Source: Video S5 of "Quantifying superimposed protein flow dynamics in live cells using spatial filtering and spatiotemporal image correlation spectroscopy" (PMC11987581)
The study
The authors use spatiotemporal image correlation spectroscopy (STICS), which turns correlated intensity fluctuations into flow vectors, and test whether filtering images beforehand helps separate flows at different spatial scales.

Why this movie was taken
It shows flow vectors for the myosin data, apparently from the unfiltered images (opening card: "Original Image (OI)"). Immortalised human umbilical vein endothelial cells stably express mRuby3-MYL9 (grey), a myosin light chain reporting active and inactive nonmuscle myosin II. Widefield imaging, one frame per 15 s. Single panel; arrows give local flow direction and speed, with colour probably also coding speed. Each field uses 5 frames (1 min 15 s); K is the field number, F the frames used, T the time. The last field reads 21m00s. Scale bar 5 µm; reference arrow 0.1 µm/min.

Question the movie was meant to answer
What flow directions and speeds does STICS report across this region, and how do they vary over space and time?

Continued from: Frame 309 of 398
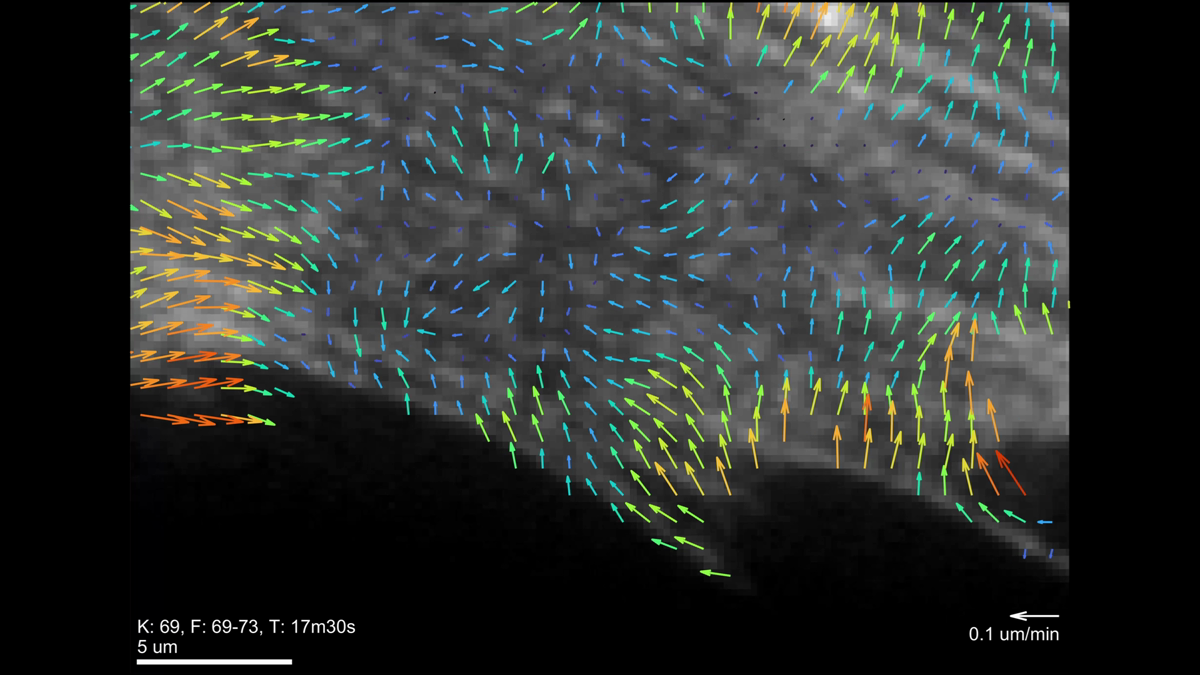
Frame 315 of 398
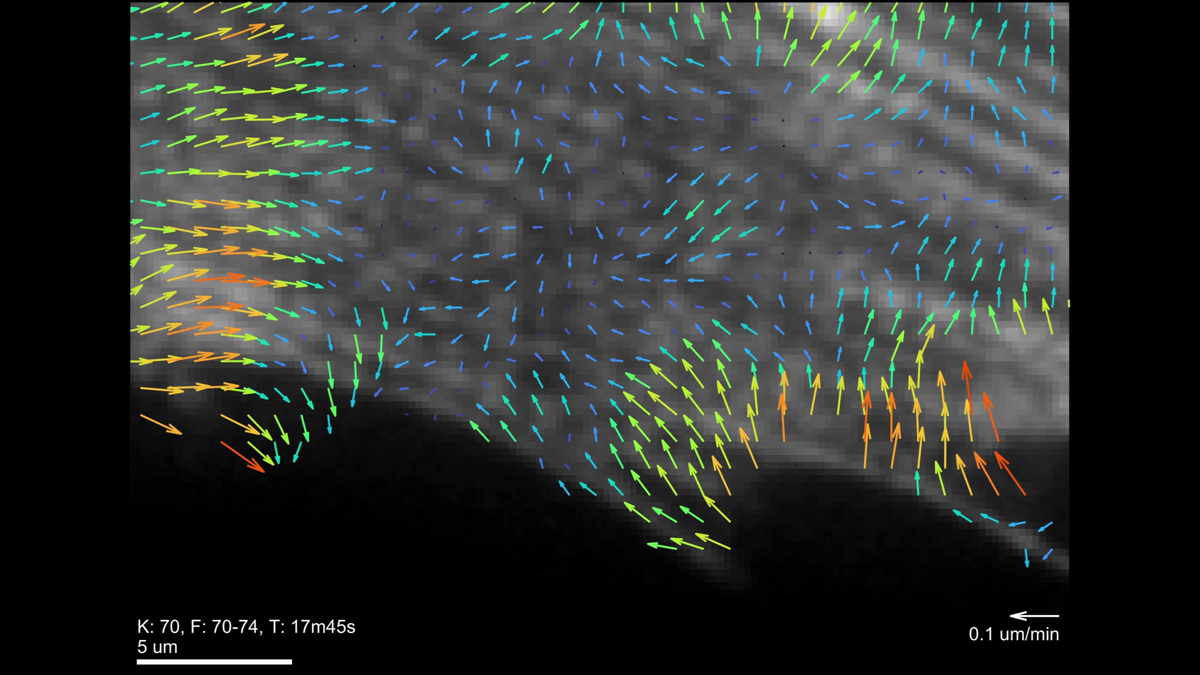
The cell's edge beside the myosin-rich patch switches locally to outward movement, while the concave margin behind the pointed corner keeps drawing in. At 17m45s, new vectors of up to about 0.1 µm/min fan outward beyond the patch, and neighbouring meshwork vectors turn toward the edge. The faint nub lies here, so advancing membrane carrying some mRuby3-MYL9 probably drives the signal. Retrograde myosin flow would point the other way. The nub reached about 1 µm within minutes, so these arrows probably understate its advance, or partly record brightening in a dim region.

Next to this fan, the inward vectors along the margin shrink almost to zero, separating the extending and retracting stretches. Within the patch, the fastest flow shifts slightly inward and stays mostly parallel to the edge. The sideways vectors over the inner bundles shorten a little, but the bundles' visible inward creep stays near 0.2 µm/min, so this is not a real pause. One image replaced in a five-image window caused all this, so the abruptness is uncertain.

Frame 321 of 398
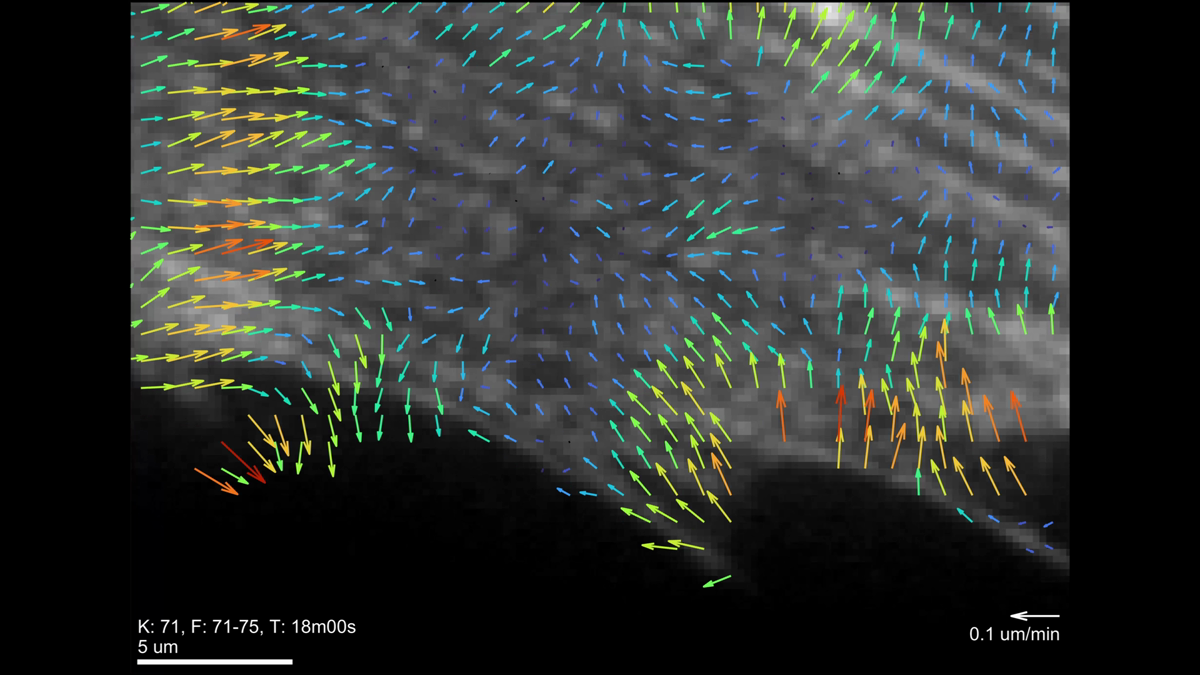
The cell's protruding stretch is widening along its edge. Outward vectors beside the myosin-rich patch now extend about 2 µm farther toward the pointed corner, covering margin that was nearly still or weakly mixed at 17m45s, and the fastest slightly exceed 0.1 µm/min. Membrane carrying a little mRuby3-MYL9 is probably advancing there: the faint fringe's outline has moved out by about 1 µm along this stretch since 17m00s. The strongest vectors lie over very dim signal, however, so their speeds are the least trustworthy.

The concave margins around the corner keep moving inward at similar speed, so extension on one stretch does not stop retraction nearby. A sparse inward vector also appears near the tip, too little to show that its anchor is slipping.

Within the patch, vectors still run mainly along the edge toward the corner, but its individual spots stay in place or shift slightly inward and the other way, so this flow probably does not track filaments. The inner bundles show slow sideways vectors in the direction of their visible creep. The outward pattern's persistence in a second window is modest support, because four of its five images are shared.

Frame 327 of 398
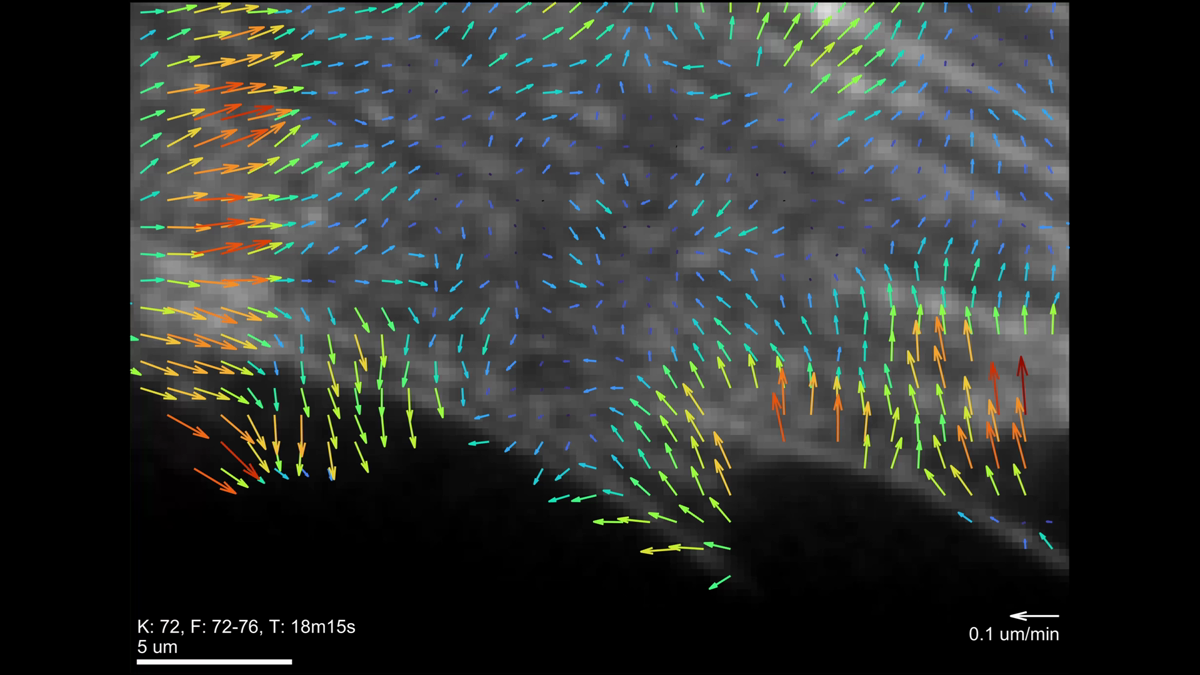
Flow reported in the edge patch now splits. Vectors nearer the free edge turn obliquely outward, joining the protruding stretch, while those farther in still point along the edge or slightly inward, with slightly more above 0.1 µm/min. At 18m00s the whole patch pointed along the edge or slightly inward. Myosin in the thin fringe may be carried with the advancing margin, but the patch's own spots do not move outward. The fringe is filling with signal while the meshwork behind the patch begins to dim, and that outward shift in brightness could rotate the arrows without moving filaments. The softer image could add apparent spreading at the edge.

The outward zone grows a little toward the pointed corner, supporting the widening suggested earlier. The concave margin behind the corner still retracts, its fastest vectors now farther from the tip, consistent with a pull centred between anchors. The inner bundles' vectors stay short although the cables still creep inward. Extension and retraction are both visible in the images, so whole-cell drift cannot explain both, but only one image in five is new.

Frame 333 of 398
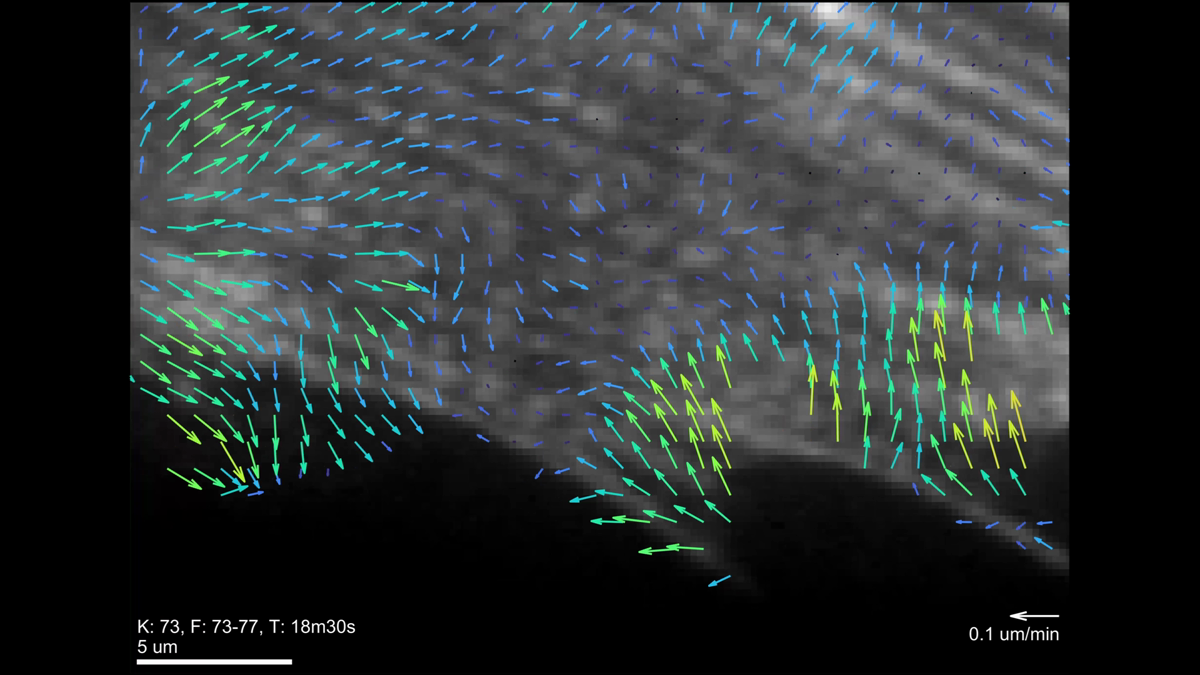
Little changes in the reported flow. Vectors in the edge patch shorten slightly, to a peak of about 0.08–0.09 µm/min, and keep their directions: those nearest the free edge point obliquely outward, those farther in along the edge or inward. The arrow colours are rescaled in this field, so they exaggerate the slowdown; length is the safer guide.

The frame numbers suggest T marks the window's centre, here about 18m00s–19m00s, when the meshwork behind the patch is losing mRuby3-MYL9 signal and the fringe is gaining it. The persistence of the split is therefore expected even if filaments only turn over in place, and the patch's spots indeed stay put or creep slightly inward.

The concave margins on both sides of the corner do not slow. They keep moving inward at about 0.1 µm/min, in step with a web and flank that visibly continue to draw back. Retraction thus proceeds steadily beside a stretch that is still extending, which favours local control of the edge, perhaps by adhesion, over a change in tension across the whole cell.

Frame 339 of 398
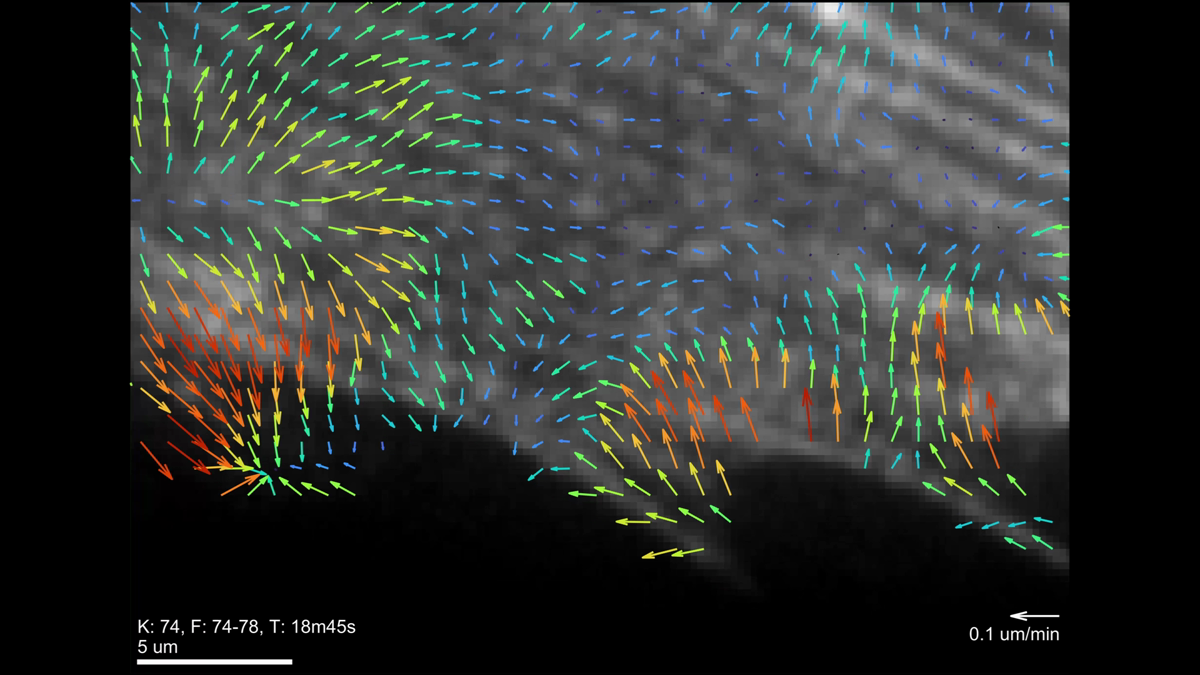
Reported flow in the edge patch now pulls apart in two directions. Vectors on the side toward the free edge turn more steeply outward and lengthen to about 0.11 µm/min, while those in the meshwork farther in point inward faster, leaving a near-still line between them. The bright spots inside the patch do not follow: they stay put or creep slightly inward. Over this window (about 18m15s–19m15s) the meshwork behind the patch dims by about a tenth while the fringe brightens, so the outward arrows probably follow a shift in brightness more than filaments moving out. Real divergence would also thin the myosin, but it should carry the spots with it.

Both concave margins beside the pointed corner keep drawing in at about 0.1 µm/min, much as in the last field, in line with their visible retreat. Vectors converging in the dark area outside the cell are not reliable myosin flow. The inner bundles' vectors stay short, although the cables still creep inward at roughly 0.1 µm/min.

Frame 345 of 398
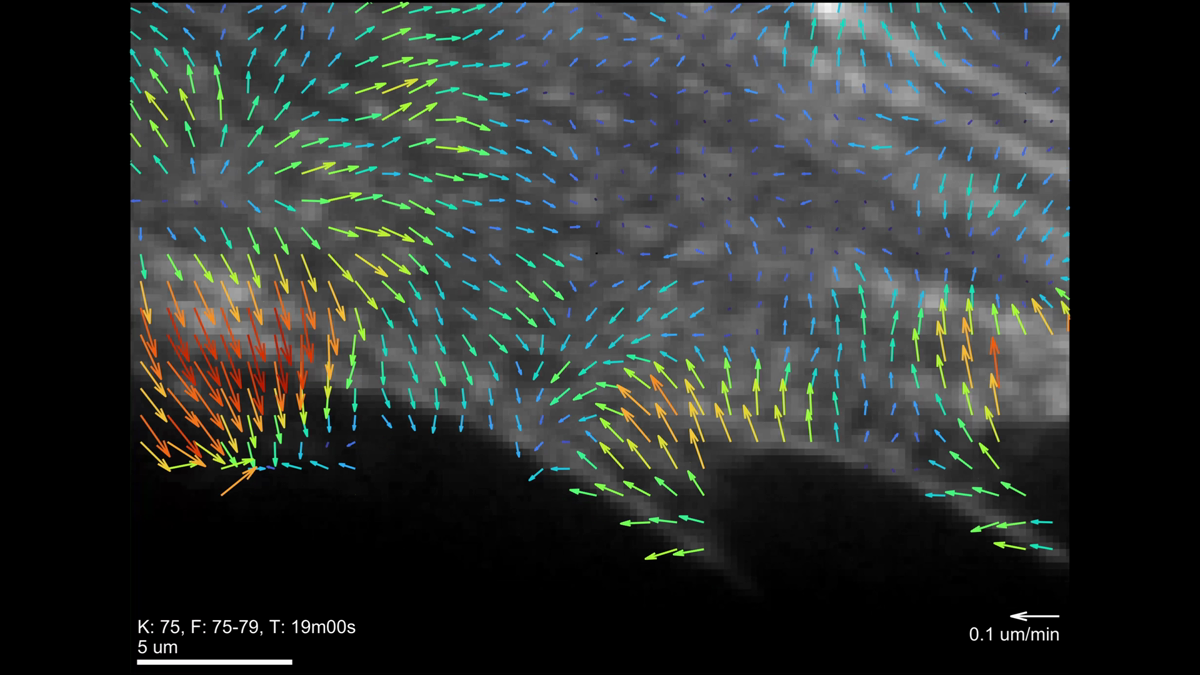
The outward pattern over the edge patch strengthens without visible outward movement of its myosin. Vectors on the outer side still slightly exceed 0.1 µm/min but now point more squarely toward the free edge, with the fastest along the patch's outer rim. The near-still line persists, while inward flow in the nearby meshwork weakens. The cluster inside the patch stays in place and its brightness hardly changes as its surroundings dim, and the meshwork behind loses signal fastest about now. Loss of myosin on the inner side, with the fringe still gaining it, would make the correlation lean outward just as seen. Local turnover therefore explains the pattern better than a stream of filaments.

The notch margin keeps moving inward near 0.09 µm/min while the far flank slows to about 0.07–0.08 µm/min, so the retraction is uneven.

Over the innermost bundles beside the far flank, short vectors now point toward the edge. The cables themselves do not move that way: their inward creep has only slowed to under 0.1 µm/min. These arrows are thus weak evidence of local contraction, and only one image in five is new.

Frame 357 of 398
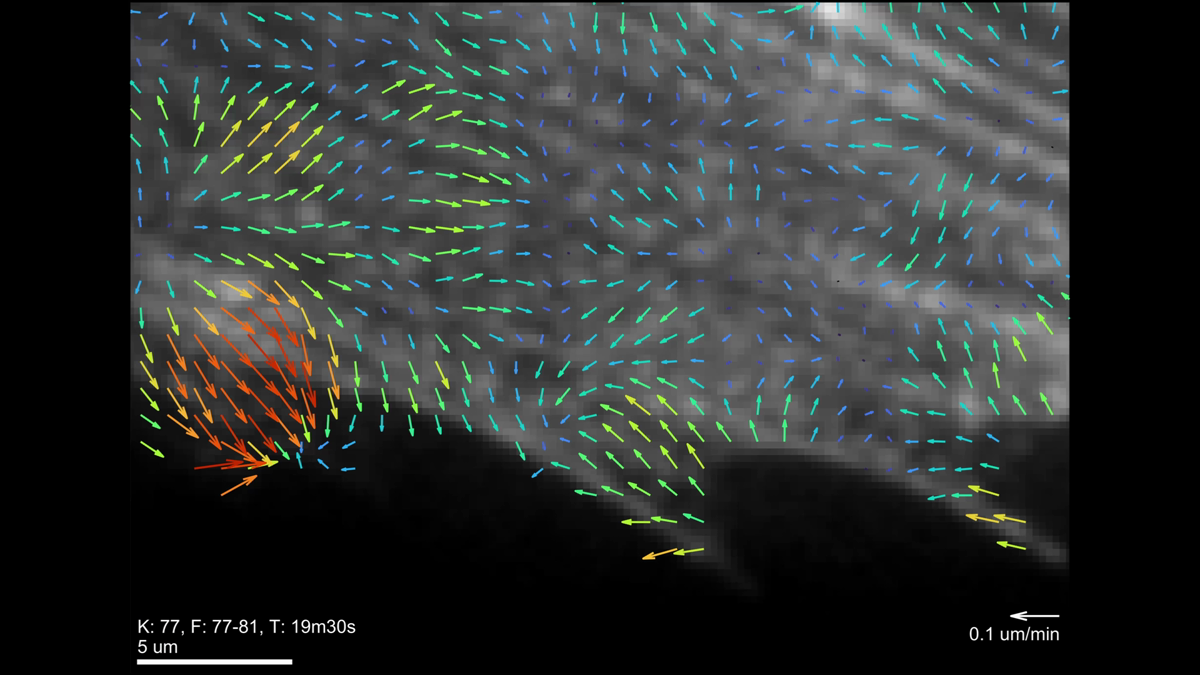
The edge patch's reported outward motion turns sideways, so that by 19m30s it heads obliquely along the patch toward the pointed corner, still near 0.1 µm/min. The near-still line behind it largely gives way to flow along the edge, so patch and meshwork now share a lengthwise component. The spots in the patch move little over this window (about 19m00s–20m00s), and if anything away from the corner, so filaments sliding toward it are unlikely. Dimming has moved from the meshwork behind into the patch itself, and its cluster starts to fade, which could rotate the arrows.

Both concave margins keep their speed at 19m15s, then slow to about 0.06–0.07 µm/min, with the far flank dropping most. This dip looks real: the margins' visible retreat also slows, and the inward creep of bundles and meshwork nearly stops. Tension and resistance across this part of the cell may be briefly near balance, though small shifts of the whole image, up to about 0.1 µm per step, contribute.

Short edge-directed vectors over some inner bundles persist, but the bundles stand still, so they do not show local contraction. Two of the five images are new since 19m00s.

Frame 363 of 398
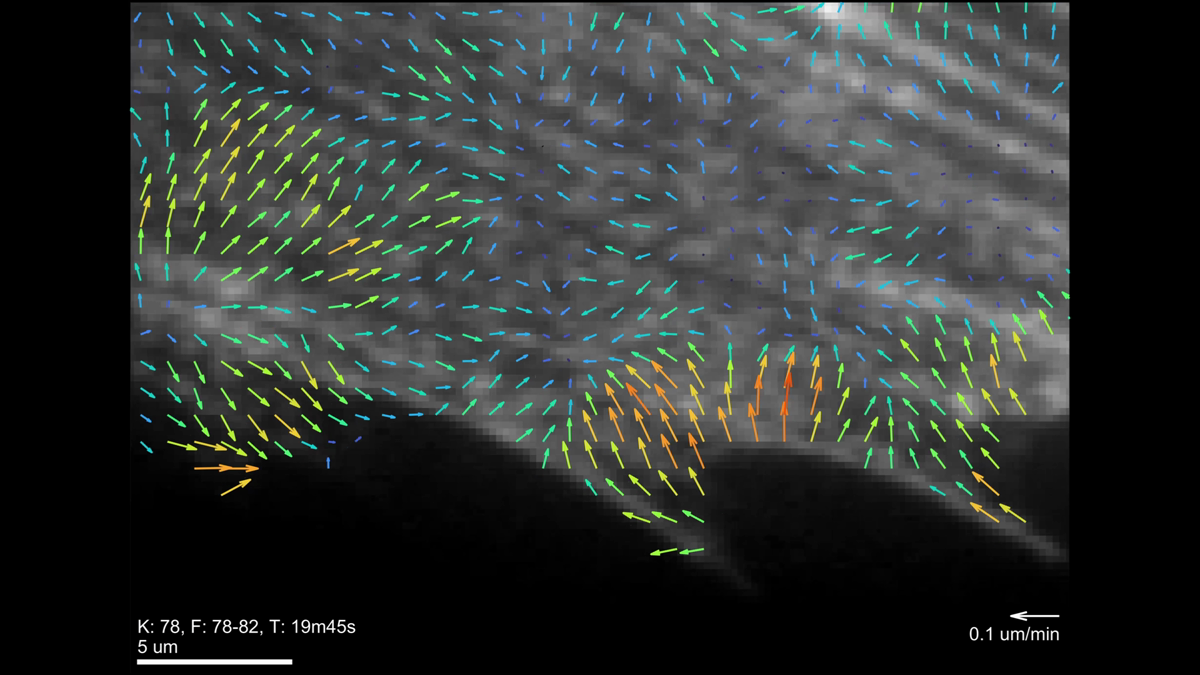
The balance at the cell margin swings from protrusion toward retraction. Reported outward flow from the edge patch falls from about 0.1 to 0.06–0.07 µm/min, and the stretch toward the pointed corner, outward one field ago, now points along the edge or inward. Behind the patch, meshwork vectors point inward over a wider area, so the dividing line now runs through the patch itself. The images agree in part: the fringe starts to withdraw on its side toward the corner during this window (about 19m15s–20m15s), and the meshwork's inward creep, almost stopped around 19m30s, resumes. Filaments may be moving inward with actin again. However, the meshwork behind has finished dimming while the patch now fades, a change in brightness pattern that could reverse the arrows by itself.

The notch and corner flank speed up to about 0.08 µm/min, so the balance suggested at 19m30s was brief. The edge-directed vectors over the inner bundles turn sideways or fade, and the bundles creep slightly inward.

A small shift of the whole image probably contributes to several of these changes. Only one image in five is new.

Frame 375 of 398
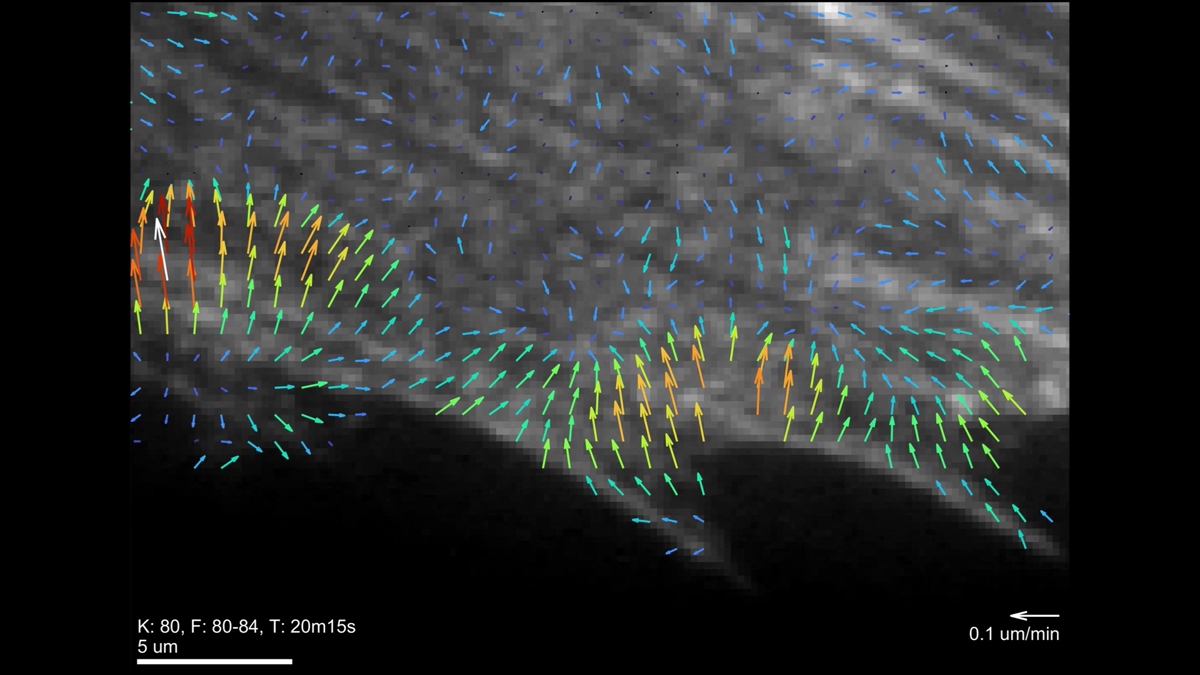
Inward movement now dominates the cell margin, while protrusion from the edge patch nearly stops. Outward vectors beyond the patch shorten and lose their shared direction by 20m15s, whereas those over its inner side point inward at up to about 0.13 µm/min. The previously protruding stretch toward the pointed corner also points inward. The patch's spots now creep inward at about 0.1 µm/min and the fringe is visibly withdrawing, so the swing to retraction is supported, with patch myosin probably coupled to inward-moving actin.

The inward band narrows as deeper vectors shorten. Myosin may be compressed where the flow stops, but the meshwork behind the patch does not brighten. The patch itself keeps fading, which flow leaving nearly still outer myosin could cause, though fading from the outer side could equally bias vectors inward.

Both concave margins speed up at 20m00s, to about 0.1 µm/min at the notch, then slow slightly. All parts of the image shift together by about 0.1 µm just before 20m15s, so some of this inward motion is shared. The meshwork's short vectors do not exclude that, because its speckles creep inward too; the nearly still edge cable is the better evidence against drift alone.

